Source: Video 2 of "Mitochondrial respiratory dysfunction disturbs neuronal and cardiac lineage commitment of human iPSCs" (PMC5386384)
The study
The authors made human induced pluripotent stem cell (iPSC) lines from patients carrying the mitochondrial DNA mutation m.3243A>G, including two isogenic lines from one patient with about 40% or about 90% mutant mtDNA, plus a line from a second patient (over 90%) and a healthy control line. They put the lines through directed differentiation into cardiomyocytes or neurons and ask how the mutant proportion affects each process.

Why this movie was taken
It belongs to the cardiac set (Movies 1 to 3), which shows live cultures after directed cardiac differentiation with sequential Activin A, BMP4/bFGF and DKK-1. The file has no detailed caption or label; from the file order it is probably the patient line with about 40% mutant mtDNA, but this is not certain. Single panel, greyscale, apparently transmitted light, with no fluorescent marker mentioned. Aggregates were generally moved to new wells for analysis at day 26 or 27; the exact day filmed, frame interval and scale are not given.

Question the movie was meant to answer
Do the differentiated cells show any contractile activity, and if so, where and with what rhythm?

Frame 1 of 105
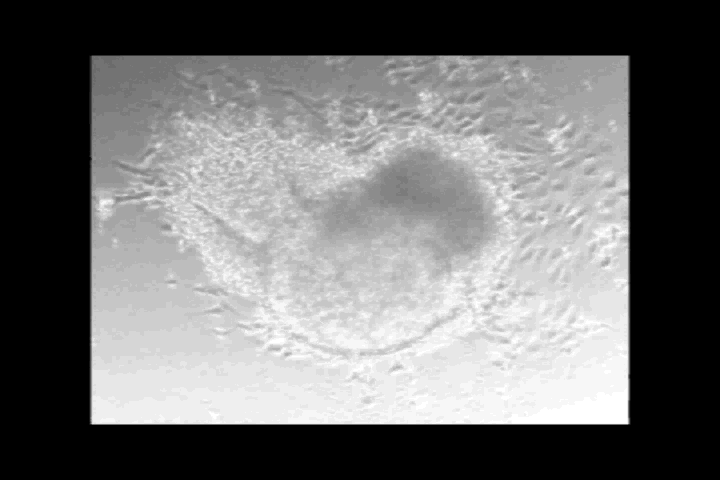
The iPSC-derived culture has formed a compact, multilayered aggregate anchored in a flatter outgrowth. Its thickest part is a crescent where stacked cells block the transmitted light; the rest of the mass is thinner and ends opposite the crescent in a smooth, continuous rim. A dense, granular cell sheet extends from one flank and tapers into strands that probably tether it to the dish, while well-spread single cells, perhaps fibroblast-like or other non-myocytes, surround the opposite side. Without a marker, none of these cells can be identified by type.

In iPSC-derived cardiac tissue generally, spontaneously depolarising cells set the pace, gap junctions spread the action potential, and calcium entry and release from the sarcoplasmic reticulum drive sarcomere shortening. Myosin and the calcium pumps consume ATP. The m.3243A>G mutation alters mitochondrial tRNA-Leu(UUR), which can impair synthesis of respiratory-chain subunits once the mutant share is high enough. This line probably carries about 40%, so the test is whether it still yields working myocytes.

One frame cannot distinguish rest from contraction. Coupled myocytes should move the tissue repeatedly and return it to the same shape, perhaps tugging the rim and strands; drift or cell crawling would not reverse rhythmically.

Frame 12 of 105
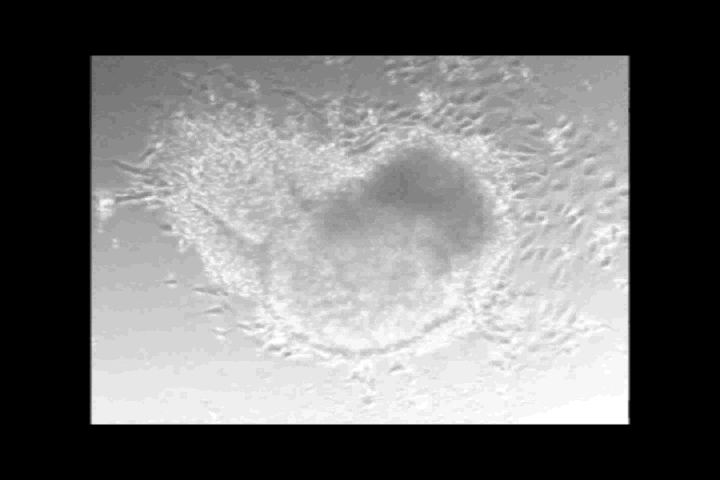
The aggregate rests through frame 8 and has just begun to contract by frame 12. At this moment it has covered roughly a fifth to a third of the distance it will prove able to move if the pull continues, so the shifts are still small. The rim of the thin tissue is drawn inward most clearly, and the crescent's flank-side end and the crease in the granular sheet edge toward the sheet, while the upper part of the sheet has moved less. The spread cells and outer tethers stay fixed, so the dish is not moving.

Because opposite sides of the mass move toward each other, tissue between them must be shortening. Coupled myocytes in the thin tissue or at its border with the sheet are the likely source, with the crescent being carried along. Calcium entering through L-type channels and released from internal stores drives such shortening in iPSC-derived myocytes (PMC3069979), but nothing here reports calcium. A single onset says nothing yet about rhythm, nor about any energy defect.

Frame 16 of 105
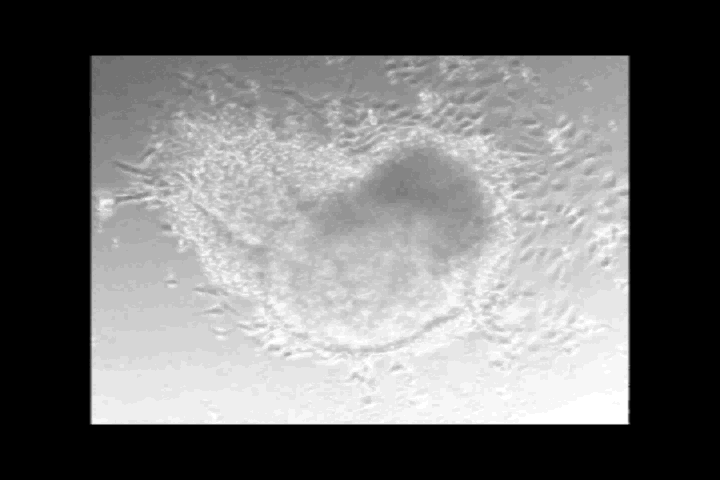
The aggregate reaches full contraction, continuing the pull that began at frame 12. The crescent's flank-side end and the sheet's crease move toward the sheet, the crescent's far edge follows less, the sheet slides toward its border with the thin tissue, and the thin tissue's rim is drawn inward. The largest local shift is only about 1% of the aggregate's width, but the spread cells do not move, so this is internal deformation.

The inner part of the sheet loses about 4% of its projected area and the thin tissue about 2%, whereas the sheet's outer margin and the zone just outside the rim are stretched by a similar amount. That pattern places active shortening in the inner sheet and the thin tissue, with coupled myocytes pulling against anchored borders. The thick crescent does not shrink and is probably carried, although its smooth texture makes internal shortening there hard to see. Recoil is unlikely, because the movement started from rest and went the same way throughout. One contraction cannot yet give a rhythm.

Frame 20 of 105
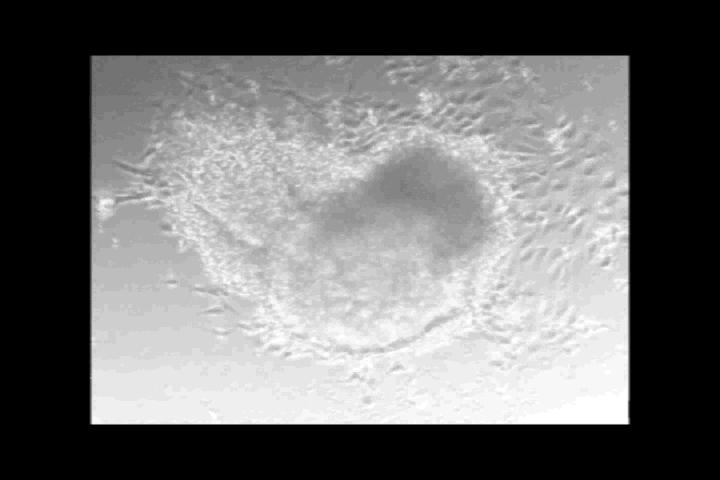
The aggregate holds its contraction rather than reversing it. The inner sheet stays fully compacted, the rim remains drawn inward and the crescent's flank-side end still lies displaced toward the sheet. Only the thin tissue and the crescent's flank-side end have begun to give back some movement, about a fifth and a tenth of theirs, while the sheet is still at its maximum. The spread cells remain fixed.

The regions are therefore slightly out of step: the thin tissue peaks first and the sheet last. The action potential may start in or near the thin tissue and reach myocytes in the sheet later, or the sheet's myocytes may simply relax more slowly; soft tissue lagging behind a distant pull would look similar. A plateau of this kind is expected while cytosolic calcium is still high and cross-bridges keep cycling. No return to rest has been seen yet, so the cycle is incomplete.

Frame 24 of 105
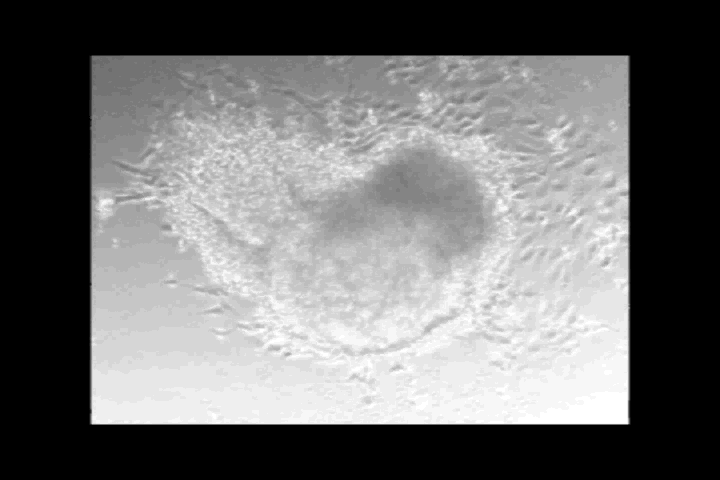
The aggregate is relaxing. The crescent's flank-side end moves back away from the granular sheet, having recovered well over half of its displacement, and the crescent's far edge returns with it. The sheet and the rim lag, each still holding about two thirds of its peak displacement, and the sheet's crease sharpens as the tissue moves back. The spread cells stay still.

This is the first clear reversal, so the shifts since frame 12 form a contraction followed by relaxation. Myocytes are probably clearing cytosolic calcium by pumping it back into the sarcoplasmic reticulum, which iPSC-derived myocytes can do (PMC3069979), so that stretched margins and attachments pull the tissue back out. The crescent recovers ahead of the sheet, which fits it being passive cargo released early, or the sheet's myocytes being activated later or relaxing more slowly. Full return to the starting shape is not yet reached.

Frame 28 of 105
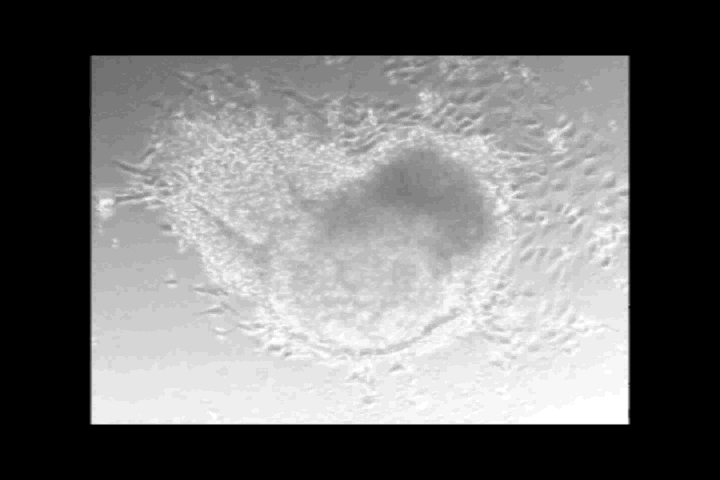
The aggregate continues to relax and has now given back about three quarters of the contraction. The crescent has almost returned to its resting place, while the sheet, its crease and the thin tissue's rim still keep about a quarter of their displacement. The sheet moves back toward its outer margin and the rim moves back outward, so tissue that had drawn together now separates, while the spread cells stay still.

The recovery is slower than the onset: the pull developed almost wholly between frames 8 and 16, but the release has already taken longer and is unfinished. A fast rise with a slow decline is what myocytes would produce if calcium release is abrupt and its removal gradual, with elastic margins restoring shape. The asymmetry also supports reading the movement toward the sheet as the active phase. This is one nearly complete contraction cycle.

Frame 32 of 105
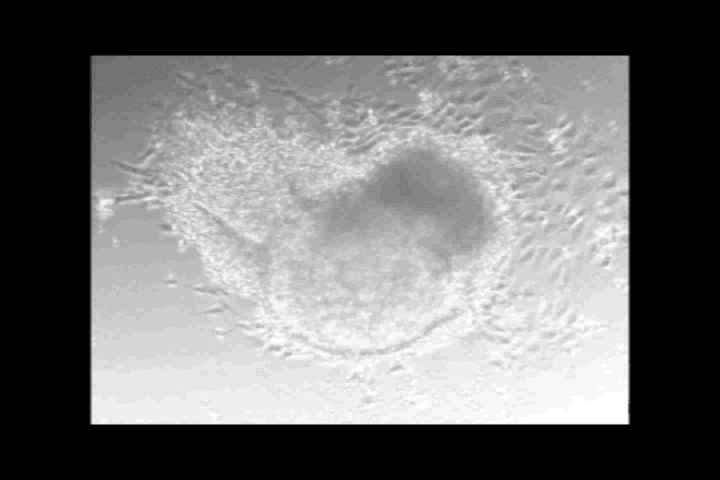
The aggregate is at the tail of its relaxation. The crescent is back at its resting position, while the sheet, its crease and the rim still keep about a tenth of their displacement, down from a quarter at frame 28. The spread cells remain still.

This slow last part probably reflects falling calcium and declining cross-bridge tension in the sheet's myocytes together with passive creep of stretched tissue; the movie cannot separate these. The contraction that began by frame 12 has therefore taken about 20 frames to rise and almost completely subside, with most of that time spent relaxing. Once resting, the pacemaking cells should drift toward threshold again, so a second movement with the same pattern would show that this is a spontaneous beat.

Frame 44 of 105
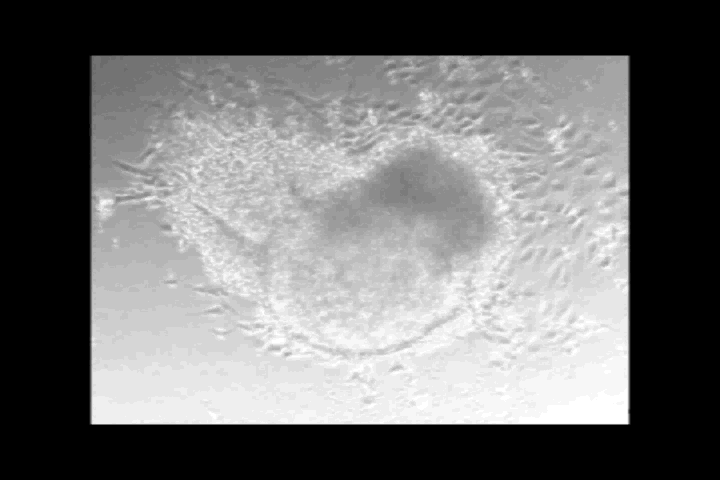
The aggregate finishes relaxing and comes to rest. The last few percent of displacement in the sheet and rim die away by about frame 40, and at frame 44 every part has the shape it had before the contraction. The fine texture still flickers, but no boundary moves with it.

The coupled myocytes are now probably in diastole, with sarcomeres relaxed and cytosolic calcium low, while pacemaking cells depolarise toward threshold. The tissue has returned to the same resting shape without help from outside movement, which crawling or outgrowth would not do. This completes one beat, but its timing relative to the next is still unknown. The quiet interval is ordinary diastole as far as this movie can tell and does not point to an energy defect.

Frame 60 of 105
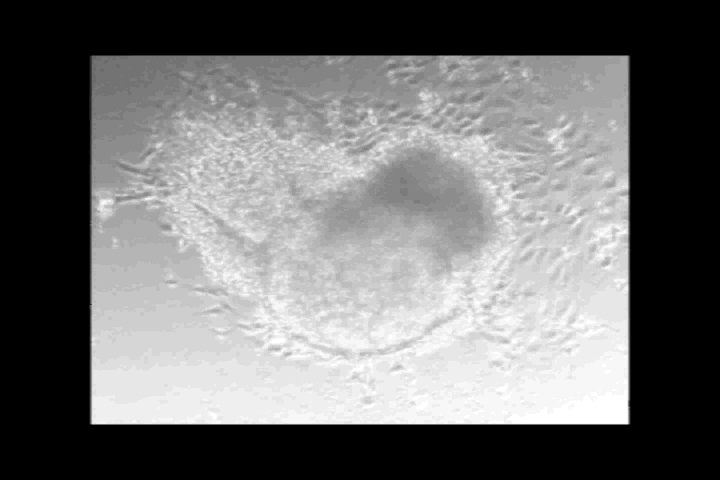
The aggregate stays at rest throughout this interval. The crescent, the sheet, its crease and the rim all hold the resting shape to within the noise also seen in the motionless spread cells, so redrawn borders in the thick tissue are not movement.

This is diastole following the contraction of frames 12 to 32. A second beat like that one lasts far longer than the gap between images, so it could not have passed unseen here. The coupled myocytes have been mechanically silent for about 20 frames since the tissue settled, during which pacemaking cells have probably not reached threshold, or have reached it without the impulse spreading. Stillness of this length does not weaken the evidence for the first beat, and neither reading points specifically to the mitochondrial mutation.

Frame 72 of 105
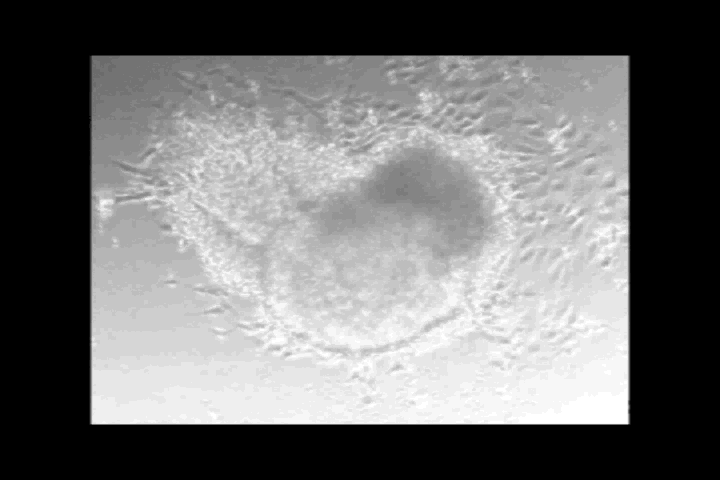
The aggregate begins a second contraction. It holds its resting shape through frame 68, then by frame 72 the crescent's flank-side end and the sheet's crease have been pulled toward the sheet, the rim is drawn inward and the sheet slides toward its border with the thin tissue. The spread cells stay put. The displacement is already about two thirds of the first beat's peak, so the onset is again abrupt.

The pattern of movement matches the first contraction closely, so the same coupled myocytes are probably firing, with calcium release triggering shortening in the thin tissue and inner sheet. The order repeats too: the thin tissue, rim and crescent's flank-side end are about three quarters of the way to their peak, while the sheet is only half way. That repeat favours a spread of activation from the thin tissue toward the sheet, or a consistently slower sheet. The beats begin about 58 to 60 frames apart, a first estimate of the interval.

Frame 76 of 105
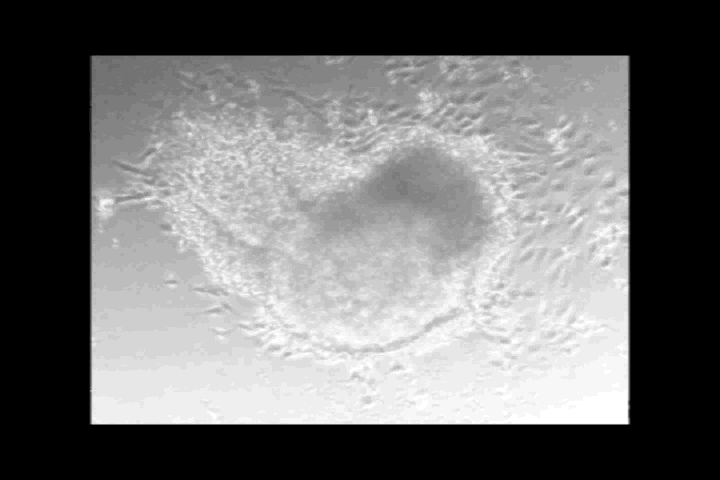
The aggregate reaches the peak of its second contraction. The sheet, its crease, the crescent's flank-side end and the rim are all displaced as far as they were at frame 16, in the same directions, and the inner sheet is again compacted by about 4% of its area while its outer margin and the zone outside the rim are stretched. The spread cells remain still.

The whole movement pattern is almost identical to that at frame 16, and its size is the same. Coupled myocytes with a fixed activation path, pulling on the same anchored borders, would give such a repeat; stiff attachments could also impose one shape whatever the origin of the impulse. The equal amplitude shows no loss of force from one beat to the next. The thin tissue has already begun to yield slightly while the sheet is at its maximum, as in the first beat.

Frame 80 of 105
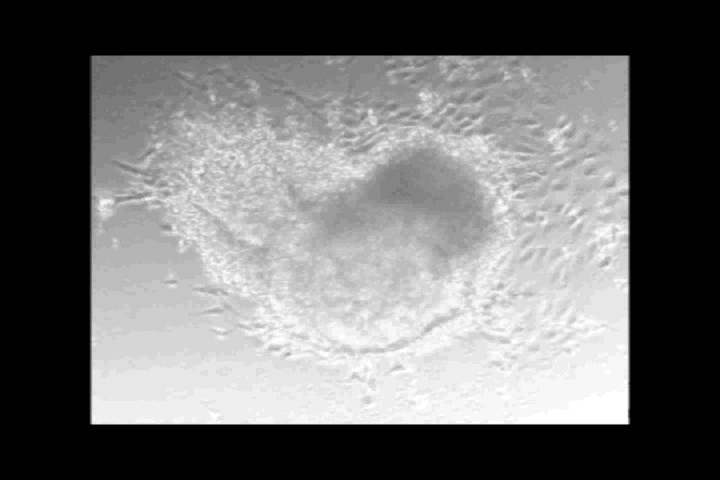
The aggregate starts to relax from its second contraction. The crescent's flank-side end and far edge move back away from the sheet, having recovered between a third and a half of their displacement, and the thin tissue returns similarly. The sheet and the rim lag, with the sheet at nearly nine tenths and the rim at about four fifths of their peak. The spread cells stay put.

As in the first beat, the crescent lets go before the sheet does. That order fits either later activation of the sheet's myocytes, or slower relaxation there, with the crescent behaving as passive cargo. The movement away from the sheet is the return phase, as at frame 24; it is not an active pull. Two contractions of the same shape and strength from one resting shape make spontaneous, coupled contraction much more likely than any drift or image noise.

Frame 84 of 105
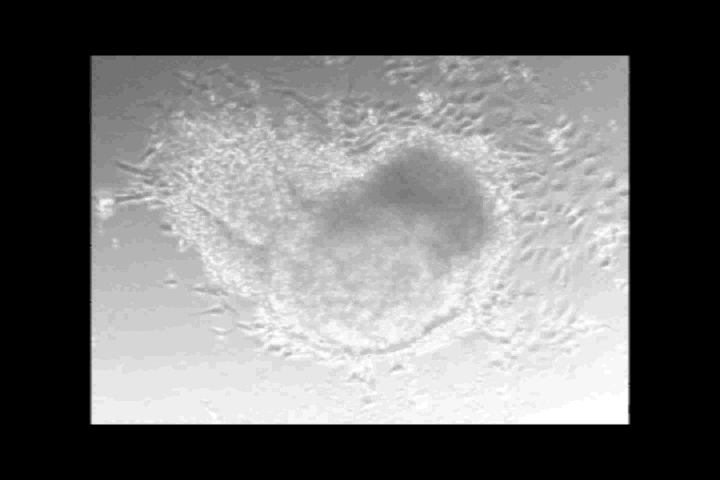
The aggregate is well into relaxation. The crescent is nearly back at its resting position, with about a seventh of its displacement left, while the sheet, its crease and the rim still keep nearly half of theirs. The rim moves outward and the sheet returns toward its outer margin, so the stretched borders are unloading. The spread cells remain fixed.

Myocytes are probably clearing calcium while elastic margins restore the shape. The sheet again relaxes last, as it did after the first contraction, so the second beat repeats its course as well as its peak shape. The decline is again slower than the rise, which took about eight frames or less. The lasting tension in the sheet could be slower calcium removal, later activation, or viscous drag, and nothing here separates them.

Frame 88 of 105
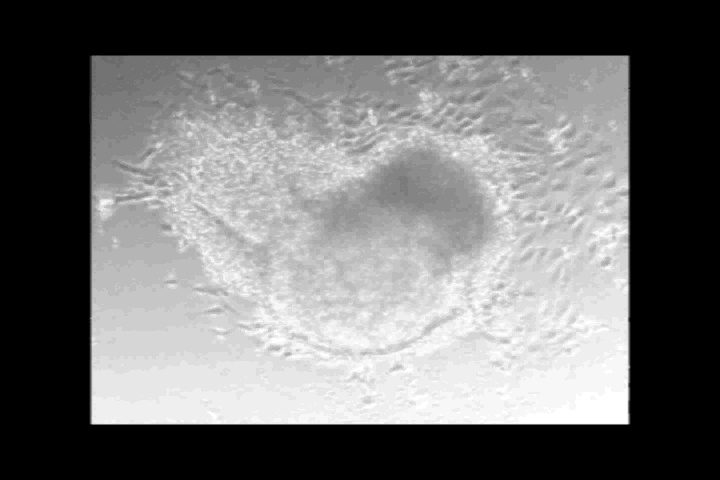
The aggregate is close to the end of its relaxation. The crescent has returned to rest, and the sheet, its crease and the rim keep only about a sixth of their displacement, down from nearly half at frame 84. The recoil expected after the second contraction has therefore occurred, led by the crescent and finished by the sheet and rim. The spread cells stay still.

Cytosolic calcium in the sheet's myocytes is probably near its resting level, with the remaining shift being residual tension or slow creep of the stretched margins. This stage lies between the first beat's frames 28 and 32, as expected if the second beat runs about 58 frames behind it. Recurrent contraction of the same tissue is now well supported; one interval still cannot show whether the rhythm is regular.

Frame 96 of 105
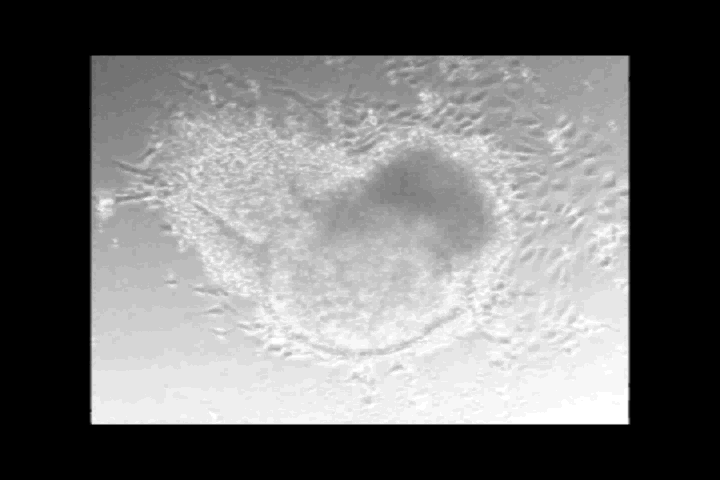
The aggregate completes its second relaxation and is practically back at rest. The last displacement in the sheet and rim fades to roughly a twentieth of the peak, and the crescent and thin tissue show no movement above noise. The spread cells are still.

Tissue that contracts and then returns to the same resting shape twice is behaving as coupled, spontaneously active myocytes would, held by elastic anchorage. The myocytes are now probably in diastole, with low cytosolic calcium and pacemaking cells moving toward the next threshold. The slow tail again belongs to the sheet and rim. No new contraction starts in this interval, as would be expected if the first pause, of about 30 frames, is typical.

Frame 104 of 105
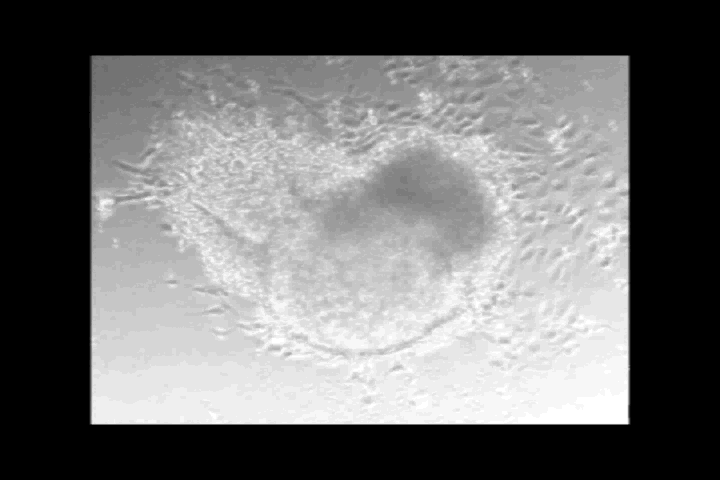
The aggregate ends the movie at rest, in the shape it had before either contraction. The sheet's crease, the rim, the crescent and the spread cells all hold position, and the redrawn outline of the crescent's thick parts is within noise.

The tissue has contracted twice, around frames 12 to 32 and 72 to 88, with the same pattern, strength and order of events, separated by about 58 frames. Coupled myocytes in the inner sheet and thin tissue are the best candidate source, because these regions compact while the borders stretch and the crescent is carried. The quiet at the end is diastole, and the movie stops before a third beat could be expected at the first interval. A single interval cannot establish regularity, the unknown frame timing prevents a beat rate, and the movie shows neither which cells are myocytes nor any effect of the mutant mtDNA.

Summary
The differentiated aggregate contracts twice and relaxes fully each time, within an outgrowth whose outer tethers and spread cells stay still. It combines a thick, light-absorbing crescent, thinner tissue with a smooth rim, and a granular sheet tethered to the dish. Coupled cardiomyocytes probably shorten as calcium rises and relax as it is cleared, while stretched margins restore shape; iPSC-derived myocytes use both calcium entry and stored calcium for this (PMC3069979), though neither is reported here.

The first contraction begins between frames 8 and 12, peaks at 16 to 20, has relaxed by about a third to two thirds at 24 depending on region, and fades by about 36. The tissue rests until 68. The second has begun by 72, peaks at 76, relaxes through 80 to 92 and leaves the tissue at rest to the end. In both, the crescent's flank-side end moves toward the sheet, the sheet slides toward its border with the thin tissue and the rim is drawn inward.

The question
The movie answers most of it. The cells show clear contractile activity. The inner sheet compacts by about 4% of its area and the thin tissue by 1 to 2%, while the sheet's outer margin and the zone outside the rim stretch. Shortening therefore probably lies in the inner sheet and thin tissue, and the crescent is mostly carried, although its smooth texture hides internal movement. The largest local shift is only about 1% of the aggregate's width.

The beats are about 58 frames apart. Each takes up to eight frames to rise and roughly 16 to 20 to relax. Each image lasts four frames of the file, so these timings are good to a few frames. A beat of this length could not have been missed in the pauses. One interval cannot establish regularity, and unknown frame timing prevents a beat rate. Two other movies of the cardiac set also show two contractions each, so contractility is not peculiar to this culture, but none of the files identifies its line. No effect of mutant mtDNA can be inferred.

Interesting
1. The two beats match almost exactly in shape and strength. One pacemaking site with a fixed conduction path could explain this, or stiff attachments could impose one shape whatever the origin. Repetition: sure; cause: a guess. Longer recording with calcium or voltage imaging would locate the origin and test regularity.

2. The regions are out of step in the same order each time: the thin tissue peaks first and the sheet last, and the crescent relaxes before the sheet and rim. Activation may spread from the thin tissue to the sheet, the sheet's myocytes may relax more slowly, or soft tissue may lag a distant pull. Order: fairly sure, at the limit of the sampling; cause: unsure. Fast calcium imaging, troponin T and connexin-43 staining, or cutting between the regions, would distinguish these.

3. The tissue rests for about half of each cycle. Few or immature pacemaking cells, weak coupling or limited energy supply could set this, but so could a cool stage: in other iPSC-cardiomyocyte clusters, beating fell from 28 to 8 per minute as temperature dropped by ten degrees (PMC10643565). In other m.3243A>G lines, all myocyte cultures contracted, and high mutant load lowered ATP in only one of two patients' cells (PMC9406376). Pacing, temperature control, ATP measurement and comparison with the healthy and 90% lines would test these.

